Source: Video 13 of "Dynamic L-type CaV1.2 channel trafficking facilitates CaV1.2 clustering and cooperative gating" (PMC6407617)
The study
The authors express fluorescently tagged L-type calcium channels (CaV1.2) in tsA-201 cells, a line derived from human embryonic kidney cells, and use live TIRF and spinning-disk confocal imaging to ask how the channels are trafficked inside the cell and near the surface, what part microtubules and actin play, and whether trafficking bears on channel organisation and activity.

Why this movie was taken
It is part of the description of how CaV1.2-containing structures behave close to the membrane in vehicle-treated cells (no cytoskeletal drug). The cell expresses CaV1.2 tagged with RFP (red) together with the accessory subunits α2δ and β3. Single-channel TIRF, so only fluorescence within roughly 100 nm of the coverslip is seen well. The view is a small cropped region, 50 by 50 pixels, in one panel. The printed clock runs from 0.0 to 70.0 s, about 0.2 s per frame. Scale bar 2 µm.

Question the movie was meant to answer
How do individual CaV1.2-containing structures at or near the plasma membrane behave over time, in themselves and relative to their neighbours?

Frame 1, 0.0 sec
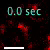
CaV1.2 is the pore-forming subunit of the L-type calcium channel. It is made in the ER and, helped by the accessory subunits α2δ and β3 expressed here, passes through the Golgi and travels in vesicles or tubules to the plasma membrane, where channels gather in clusters. From work on other cargo, kinesin and dynein carry such carriers along microtubules, cortical actin can tether or hinder them near the surface, and endocytosis and recycling return channels to and from the membrane. This tsA-201 cell has had no cytoskeletal drug, so the movie samples trafficking with both filament systems intact. CaV1.2-RFP marks the channel wherever it sits, so TIRF alone cannot tell a cluster inserted in the membrane from a carrier just beneath it.

At the start the channels are unevenly distributed: discrete CaV1.2 structures sit apart with little signal between them. The most prominent, near the centre, is elongated, with a strong end and a bent, dimmer extension, together nearly 2 µm long. It could be a tubular carrier, with the dim part perhaps lying deeper or holding fewer channels, or a row of puncta too close to resolve. Smaller neighbours lie around it. One frame cannot show which are mobile; following whether the parts move together or separate should help to distinguish these possibilities.

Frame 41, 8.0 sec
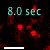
CaV1.2 structures here split into two behaviours: a few hold their place while others come and go within seconds. The strong end of the central structure stays put for all 8 s, as does the punctum near the top, so both are probably tethered carriers or channel clusters in the membrane. The dim extension is gone by 1.4 s, so it was not a lasting part of that spot; more likely a mobile carrier or tubule passed by or withdrew deeper, beyond TIRF's reach.

A CaV1.2 punctum lights up briefly about 1 µm from the stable one at 1.0 s, and one is back near that place from 5.0 s, strongest at 5.4–5.8 s. It fades by 6.2 s, a punctum about 0.7 µm farther round is strong at 6.8 s, and after another dim spell one lies about 1.5 µm from the stable punctum from 7.6 s, equally strong by 8.0 s. A single carrier hopping between stops would cover this at roughly 0.5 µm/s overall, with quicker hops between pauses, as microtubule motors often give. Each hop includes a dim moment and a dim patch stays behind at the middle stop, so separate carriers rising from deeper cytoplasm remain possible. Nothing here demonstrates fusion.

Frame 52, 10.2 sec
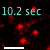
The CaV1.2 structures now show three behaviours side by side: holding still, wandering locally and travelling fast. The central punctum and the one near the top keep their places, strengthening the case that they are tethered.

The punctum that had appeared by 8.0 s shifts about 0.4 µm within 0.4 s, dims by 8.8 s, then brightens from 9.4 s and drifts partway back. Probably it is a carrier held loosely near the membrane, moving in and out of the TIRF field, perhaps through short motor pulls against an actin tether. This recovery argues against channels dispersing into the membrane after fusion, though replacement by another carrier cannot be excluded.

A third CaV1.2 structure emerges at 9.8 s and by 10.2 s is about 0.5 µm nearer the central punctum, with a dim side lobe. If it is one carrier, its speed of roughly 1 µm/s suits microtubule motors. Its arrival is partly hidden by the scale bar, so its origin is unknown.

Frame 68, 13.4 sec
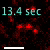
The fast CaV1.2 carrier runs up to the row, and a new punctum builds up there, probably with the channels it brings. Frame by frame the carrier advances about 1 µm between 10.0 and 10.6 s, near 1.7 µm/s and almost straight, as a microtubule-motor run would be. By 10.8 s it has dimmed, about 0.6 µm short of a weak spot lying 0.8 µm from the central tethered punctum. That spot brightens at the same moment, fluctuates, and by 12.0–12.8 s rivals its neighbours. Delivery to this spot, by docking or by joining a small cluster already there, is the simplest reading. The last step is not resolved, so the carrier may instead have sunk out of the TIRF field while other channels gathered.

The new punctum and the central one stay separate, and no spreading burst indicates exocytosis; the arriving channels remain concentrated.

The wandering punctum now shifts only about 0.2 µm, so that carrier has probably become more firmly tethered; mobility can evidently change within seconds.

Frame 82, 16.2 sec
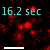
CaV1.2 structures now interact: the wandering carrier closes on its neighbour, and the two touch and may exchange or pool channels. From 13.8 s it moves toward the middle punctum of the row of three, covering about 0.4 µm by 14.8 s, when the two join into one bent structure. At 15.2 s two peaks are still visible, but by 15.8 s there is a single, larger and stronger punctum, as coalescence would give.

By 16.2 s a compact punctum is back about 0.9 µm away, while the middle one stays enlarged. A transient contact followed by separation is therefore possible, as is a brief dip of the carrier below the TIRF field. Lasting fusion followed by arrival of another carrier fits too; overlap within the resolution limit cannot prove membrane mixing.

The mobility shows that the carrier's firmer tethering was only temporary. Meanwhile, the other punctum in the row and the one near the top hold their places, and a diffuse CaV1.2 patch below the row strengthens from 15.8 s, probably another carrier nearing the membrane.

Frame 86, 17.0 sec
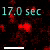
A CaV1.2 carrier makes a second contact with the middle punctum and this time appears to coalesce with it, about a second after the two looked separate. The compact punctum persists through 16.4 s, about 0.9 µm away, then vanishes by 16.6 s. By 16.8 s the middle structure has gained a strong bulge on that side, still present at 17.0 s. If this is the same carrier, it covered roughly 0.6 µm in 0.4 s, about 1.5 µm/s, consistent with a quick microtubule-motor run. The middle body's signal rises by about half across this contact, at least as much as the lost carrier had carried, so its channels have probably been added rather than lost below the TIRF field. No intermediate position is resolved, and channels rising beside the middle punctum could mimic this. The asymmetric shape suggests that the two have joined but not yet rounded up into one.

The diffuse CaV1.2 patch below the row briefly forms a streak toward the tethered punctum at 16.6 s, then weakens by 17.0 s. My earlier suggestion that it was nearing the membrane now looks doubtful; a deeper, passing tubule or carrier fits better. The other row punctum stays in place.

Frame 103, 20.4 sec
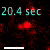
The middle CaV1.2 structure keeps what it gained, persisting as one compact, strong cluster while channels around it keep coming and going. The bulge is gone by 17.6 s, but the cluster still carries more than twice the signal that the middle punctum had at 12–14 s, matching or exceeding that punctum and the carrier together. Coalescence into one body is therefore likelier than another brief touch, although overlap within the resolution limit cannot be excluded.

On the same side a small punctum lies about 0.8 µm away at 18.2 s and is lost by 18.8 s. A strong one appears about 1.3 µm out at 19.4 s, is about 0.3 µm nearer by 20.0 s, and remains as a weak patch at 20.4 s. One carrier repeatedly leaving and returning, perhaps tethered or shuttling along one filament, would explain this, as would several carriers using the same route.

The adjacent row punctum stays in place, seems bridged to the middle one, then weakens slightly from 19.8 s. It may be sinking a little or passing channels to its neighbour.

The elongated structure to the upper left also fades largely in place, reappearing only weakly, as a tubule or carriers dipping below the TIRF field would. The top punctum holds still.

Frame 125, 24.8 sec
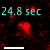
Neighbouring CaV1.2 structures make reversible contact, then another carrier appears to join them. The adjacent row punctum and the middle cluster close up into one compact body by 21.8 s, which holds through 22.6 s. The row punctum stretches out again at 23.4 s and has its own peak at 24.8 s, near its old position. Touching without complete mixing fits this best, though fusion then fission, or a dip below the TIRF field, remains possible. Its return argues against bleaching as the main cause of its earlier weakening.

A punctum about 1.1 µm from the cluster at 22.6 s is dimmer and nearer at 23.4 s, then joined to it by a bridge at 24.0 s. By 24.8 s it has become a short tail. If this is one carrier, its net approach was only about 0.3–0.4 µm/s, suggesting halting transport or tethered pulling. The faint haze beside the tail could be spreading channels or deeper tubules, so it does not establish exocytosis. The top punctum stays put.

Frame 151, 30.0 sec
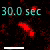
The middle CaV1.2 cluster takes in its tail, then sheds material on the same side, so apparent fusion and fission follow within seconds. The tail shortens by 25.6 s and is gone by 26.6 s, leaving one compact body. As the tail shortens the body's signal climbs by at least 15% and holds there until 28.0 s, as it should if the carrier joined; sinking out of TIRF's reach would have lost signal instead. The adjacent row punctum is drawn into the same body over these seconds.

Between 28.0 and 28.4 s the body loses about a fifth of its signal. The row punctum draws apart again at 28.2 s, and a nub at the opposite edge becomes, by 29.2 s, a weak, separate punctum about 0.8–0.9 µm from the cluster. That punctum is much stronger at 30.0 s in nearly the same place, while the cluster stays weaker. Loss from the body as a daughter appears is what fission predicts, although a different carrier rising at this repeatedly visited site remains possible, since the punctum brightens for over a second after the body's drop.

This second cycle of the row punctum supports reversible contact over lasting fusion. By 30.0 s the pair forms a narrow, linked band, aligned with the new punctum, perhaps along a shared filament or tubule. The top punctum stays put.

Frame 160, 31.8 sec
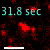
The satellite CaV1.2 carrier stays beside the middle cluster but stretches, weakens and swings around it, as a flexibly tethered carrier or short tubule might. It remains compact and strong through 30.6 s, linked to the cluster by dim signal, then lengthens at 30.8 s and becomes patchy and dimmer by 31.2 s. At 31.6 s a small punctum bridged to the cluster and a fainter spot about 0.7 µm away take its place; the small punctum can be followed from the satellite's position, about 0.5 µm round the cluster in under a second. By 31.8 s it trails a weak tail. The carrier may have been pulled out and divided, or part of it may have sunk out of TIRF's reach. Dispersal after exocytosis is less likely, since no brightening precedes the dimming and a discrete spot re-emerges.

The cluster and the attached row punctum brighten a little by 30.4 s but stay well below their joint signal at 25–28 s. With the satellite added, the total at 30 s roughly equals that of the earlier single body, so a satellite budded from the cluster remains the better reading. The satellite has also left the row's line, which argues against a fixed shared track. The row punctum stays attached, and the top punctum holds its place.

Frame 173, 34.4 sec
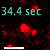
The satellite CaV1.2 carrier settles at a new place beside the middle cluster, probably caught by a tether but still free to move in depth. It is almost lost by 32.2 s, then reappears compact by 32.6 s, about 0.4 µm from its 31.8 s position and 1 µm from the cluster. It dims sharply at 33.6 s and recovers at nearly the same spot by 34.0–34.4 s. This fits a carrier bobbing at the edge of the TIRF field better than a run along a microtubule, and the recovery argues against dispersal by exocytosis. A second carrier docking at the same site remains possible. My suggestion that the satellite had divided now looks weaker, because no lasting second daughter is seen.

The row punctum draws in against the cluster by 32.6 s, shows as a lobe again at 33.6–34.0 s, and by 34.4 s the pair is one strong, rounded body. The stronger peak fits overlap or pooling of channels, but the earlier separations make lasting fusion uncertain. The top punctum stays put.

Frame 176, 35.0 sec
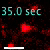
The satellite CaV1.2 carrier leaves its tethering site again, and the middle cluster extends toward that side. The satellite dims almost in place by 34.6 s, with weak signal linking it to the cluster, and is gone by 34.8 s. At the same time the cluster broadens on that flank, and by 35.0 s it tapers into a faint tail. Had the satellite been drawn in to dock, the cluster should have brightened; instead the signal of the two together falls by about a fifth. The satellite has therefore probably sunk out of the TIRF field while channels within the cluster rearranged, though a docked carrier tilted into the cell would look similar. No brightening or spreading precedes the loss, so exocytosis is not supported.

The far edge of the cluster, where the row punctum had merged, weakens as the near flank grows, suggesting shifting parts rather than simple addition. Near the scale bar, another CaV1.2 punctum strengthens steadily, probably a carrier rising or emerging from behind the bar. The top punctum stays put.

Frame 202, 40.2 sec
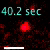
The satellite CaV1.2 carrier returns, closes on the middle cluster, swings around its edge and disappears against it, more like a carrier on a flexible tether or curved filament than one on a straight run. A punctum is back by 35.2 s and strong by 35.8 s, about 1 µm away, arguing against lasting docking at 35.0 s. It holds at roughly 0.9 µm through 37.6 s, then moves about 0.4–0.5 µm to form a joined lobe by 38.4 s, near 0.5–0.6 µm/s and compatible with a motor pull. The lobe is drawn close at 38.8 s, and by 39.0 s a single round body is left.

This resembles coalescence, but the pair together lose about a quarter of their signal and the cluster gains nothing lasting, unlike the contact at 17 s. The satellite has more probably dropped below the TIRF field. At 39.4 s a weak spot shows farther around the cluster, and by 40.2 s a strong bump lies on that flank, perhaps the same carrier resurfacing, or another arrival. Exocytosis is not shown, since no spread accompanies the loss.

The top punctum stretches and shifts about 0.3 µm by 38.4 s, then comes back and dims by 40.2 s, so its tether is looser than my earlier notes implied. The punctum by the scale bar vanishes by 35.8 s, so its rise was transient.

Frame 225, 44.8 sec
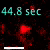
The middle CaV1.2 cluster keeps changing shape, as carriers docked on flexible tethers or a short tubule would if pulled in different directions, and then probably sheds a piece. Its protrusion lies on the upper flank at 40.2 s, points sideways at 41.8 s, is upper again at 42.4 s and back to the side by 43.2 s, while the cluster's signal stays nearly level, so these are rearrangements rather than gains or losses.

By 44.0 s the body stretches from roughly 1 to 1.4 µm, with lobes at opposite ends. The lower lobe then runs out into a patch about 0.9 µm from the cluster's centre at 44.4–44.6 s. Over the same second the cluster loses about a fifth of its signal, roughly what the patch gains. A tubule or carrier pulled from the cluster fits this best; in other cells motors stretch endosomes and help membranes divide (PMC4071412). The faint, broken CaV1.2 strand reaching toward a small punctum about 1.7 µm away at 44.8 s is probably this material dispersing along a filament or sinking, although a deeper tubule entering the TIRF field is possible. No compact daughter persists, so fission is likely rather than shown. The top punctum stays near its place, so its tether evidently survived its earlier excursion.

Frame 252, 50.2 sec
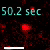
The middle CaV1.2 cluster briefly gains a strong arm on its lower side, then loses it and ends more compact. The faint strand beneath it at 44.8 s gives way by 45.6 s to a thick, joined protrusion reaching about 0.8 µm from the cluster's centre. A tubule or carrier has probably risen along that path and docked, making contact with the cluster likelier than I could say before, though the cluster might instead have extended a tubule itself.

By 46.6 s the arm's outer end is a weak patch in nearly the same place, and by 47.6 s it is almost gone. Fading in place suits sinking out of the TIRF field better than retraction. The brief brightening and loss could also accompany exocytosis, but no outward spread is resolved. A dim patch farther out at 47.6 s may be the carrier leaving.

The side lobe sharpens again at 47.6 s, then draws in by 49.2 s. At 50.2 s the cluster is smaller, from lost channels, deeper tilt or bleaching. The top punctum stays tethered.

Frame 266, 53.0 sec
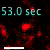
CaV1.2 carriers collect at sites around the middle cluster, while the cluster itself stays anchored and only reshapes. About 1.6–1.7 µm from the cluster, to its lower side, a faint patch becomes a compact punctum, strongest near 52.0 s and still present at 53.0 s, with net drift of only about 0.2 µm. Growth almost in place suggests a carrier coming up and being caught by a tether, rather than a run along a microtubule, though channels gathering in the membrane would look similar.

Near the left edge, weak, shifting CaV1.2 patches give way after 52.0 s to a strong, elongated structure about 1 µm long, probably a tubule or several carriers tilting into the TIRF field. Beneath the cluster, a diffuse strand at 51.2 s breaks up, and a patch about 1.3 µm away strengthens by 53.0 s; no continuous connection is resolved.

The cluster's side lobe shows again at 51.2 s, then draws in. Its signal is lowest near 51–52 s and by 53.0 s is only back to its level at 50.2 s, about a quarter below that of 43 s. Its earlier shrinkage therefore persists. Shed channels or a deeper position could both explain it, and the small rebound shows that bleaching is not the whole cause. The top punctum stays tethered.

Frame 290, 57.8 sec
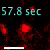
The middle CaV1.2 cluster stays anchored but turns its long axis, as a docked group of carriers or a short tubule would when pulled from changing directions, and then regains signal. It draws in its side lobe by 53.8 s, stretches sideways again to about 1 µm by 55.4 s, shortens by 56.2 s, then lengthens downward at 57.0 s and ends broader and rounder at 57.8 s. From about 56 to 57.8 s its signal climbs by roughly a quarter. Diffuse CaV1.2 signal beneath it keeps rearranging and by 57.8 s reaches its lower edge, so material may be joining the cluster from below, or the cluster may be settling closer to the coverslip. The cluster brightens as this haze nears, so channels spreading from it after exocytosis are unlikely.

The lower-side punctum holds its site through 55.4 s, blurs into a weak streak by 56.2 s, partly recovers at 57.0 s and is gone by 57.8 s. Its tether probably let it sink, although a dim patch about 0.8 µm away could be the same carrier moving off. The structure near the left edge flickers but persists, so it is now held as well. The top punctum stays tethered.

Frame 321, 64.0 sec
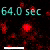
CaV1.2 carriers keep visiting the surroundings of the middle cluster, and one leaves on a fast, directed run. Patches 1–1.4 µm to the cluster's lower side brighten at 58.8 s, and from the outer one a compact carrier sets off. It can be followed in almost every frame from 59.2 to 60.4 s, along a path that curves round the cluster's side and out of the crop, about 1.5 µm in the first second. A steady 1.5 µm/s in one direction fits a microtubule motor far better than diffusion or bobbing in depth.

The patches left behind break up, form a strand about 1.2 µm long at 60.8 s, then fade, probably a tubule or file of carriers dipping through the TIRF field. Between the cluster and the left-edge structure, another punctum appears at 61.6–62.0 s and is gone by 63.0 s; one about 0.6–0.7 µm away at 64.0 s may be the same carrier.

The cluster stays anchored and compact, its centre shifting only about 0.1–0.2 µm and its signal nearly level, so these visits bring it no measurable lasting gain.

The left-edge structure shortens by 60.8 s and lengthens again by 63.0 s, so it is held but flexible. A new punctum about 1.1 µm from the steady top one holds from 62.0 s, probably freshly tethered.

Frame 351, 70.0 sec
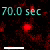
The CaV1.2 structures end as they began, with anchored clusters among mobile, recurring carriers. The middle cluster shifts by no more than about 0.2 µm and its signal stays within about a tenth of one level, so it is neither losing nor gaining channels steadily; a stable cluster can evidently sit within busy traffic.

Beneath it, CaV1.2 patches repeatedly condense and disperse. A punctum about 1.3 µm away at 67.0–67.6 s is lost, then one lies at nearly the same spot at 70.0 s; another place about 1.5 µm below lights up at 64.0, 66.0 and 68.0 s. Recurrence suggests favoured tethering sites or tubules bobbing in depth, though different carriers could use them.

The punctum between cluster and left-edge structure apparently moves toward that structure, about 0.7 µm in 2 s, then disappears by 67.0 s. Halting motor transport fits; joining is unproven. The left-edge structure bends into a hook by 68.0 s, then shrinks to a short remnant, perhaps withdrawing or leaving the crop. The top punctum stays tethered, while its newer neighbour weakens. No resolved spreading burst demonstrates exocytosis.

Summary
CaV1.2 channels pass from ER and Golgi into vesicles or tubules. In atrial cells CaV1.2 lies along microtubules and cortical actin, and recycles to the surface by an actin-dependent Rab11a route (PMC6135870). Here, with both filament systems intact, anchored and mobile CaV1.2 structures coexist for 70 s, and the anchored ones grow and shrink by joining and shedding.

The top punctum stays tethered, apart from an excursion of about 0.3 µm near 38 s. A carrier runs up to the row at about 1.7 µm/s (10.0–10.6 s), and a second punctum builds up where it arrives, beside the original central one. A wandering carrier touches this middle punctum at 14.8–15.8 s, reappears apart, and joins it at 16.8 s. The middle body then holds more than twice its earlier signal. The original punctum joins and parts twice (about 21.8–23 and 25–28 s) and is not distinct after 34.4 s. The body takes in a tail at 25 s, then loses about a fifth of its signal at 28.2–28.4 s as a satellite appears. That satellite comes and goes until 39 s. The cluster probably sheds another piece at 44 s, dims until about 51 s, partly recovers by 58 s and is then steady. Another carrier leaves on a directed run of 1.5 µm/s at 59–60 s. No exocytosis is demonstrated.

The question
Largely answered, at the resolution of light microscopy. Individual CaV1.2 structures range from nearly immobile through locally wandering to fast, and some switch within seconds. Separate structures approach one another, touch, and coalesce into one larger cluster. At 17 s the joined body's signal matches or exceeds the two parts together and stays so, which favours true merger over overlap followed by departure. Not every contact lasts: the original punctum separates twice with its own signal intact, and the satellite's disappearance against the cluster at 39 s adds nothing, so it probably sank. Coalescence is also partly undone, as material leaves at 28 and probably at 44 s. The movie cannot show whether membranes mixed, or whether channels are inserted in the plasma membrane or held in carriers beneath it. The brightest parts are clipped by the display, so signal sums are approximate.

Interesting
First, cluster size seems set by a balance of fusion and fission. Endosomes elsewhere fuse and divide rapidly to exchange cargo, and motors help pull them apart (PMC4071412); CaV1.2 carriers may do the same and so set how many channels sit together. I am fairly confident of the joining at 17 s, moderately of the splits. Photoconverted CaV1.2 in one partner would show whether channels mix.

Second, the middle cluster's flanks are visited again and again (17–40 s). Endosome runs often end where microtubules cross or endosomes meet (PMC4071412), so it may be a docking hub at such a place. I am moderately sure of recurrence, less of a hub. Imaging CaV1.2 with labelled microtubules and actin, and comparing visits with randomised positions, would test it.

Third, puncta disappear and return at nearly the same place (33.6–34.4, 67–70 s). In other cells, myosin Vb holds Rab11 recycling vesicles to cortical actin (PMC4071412), and Rab6 secretory vesicles become immobile at cortical sites where they fuse (PMC5399970). Tethered CaV1.2 carriers may likewise bob in depth before insertion. I am moderately confident, although replacement is possible. Two-angle TIRF would measure depth, and an extracellular pH-sensitive tag would reveal insertion.

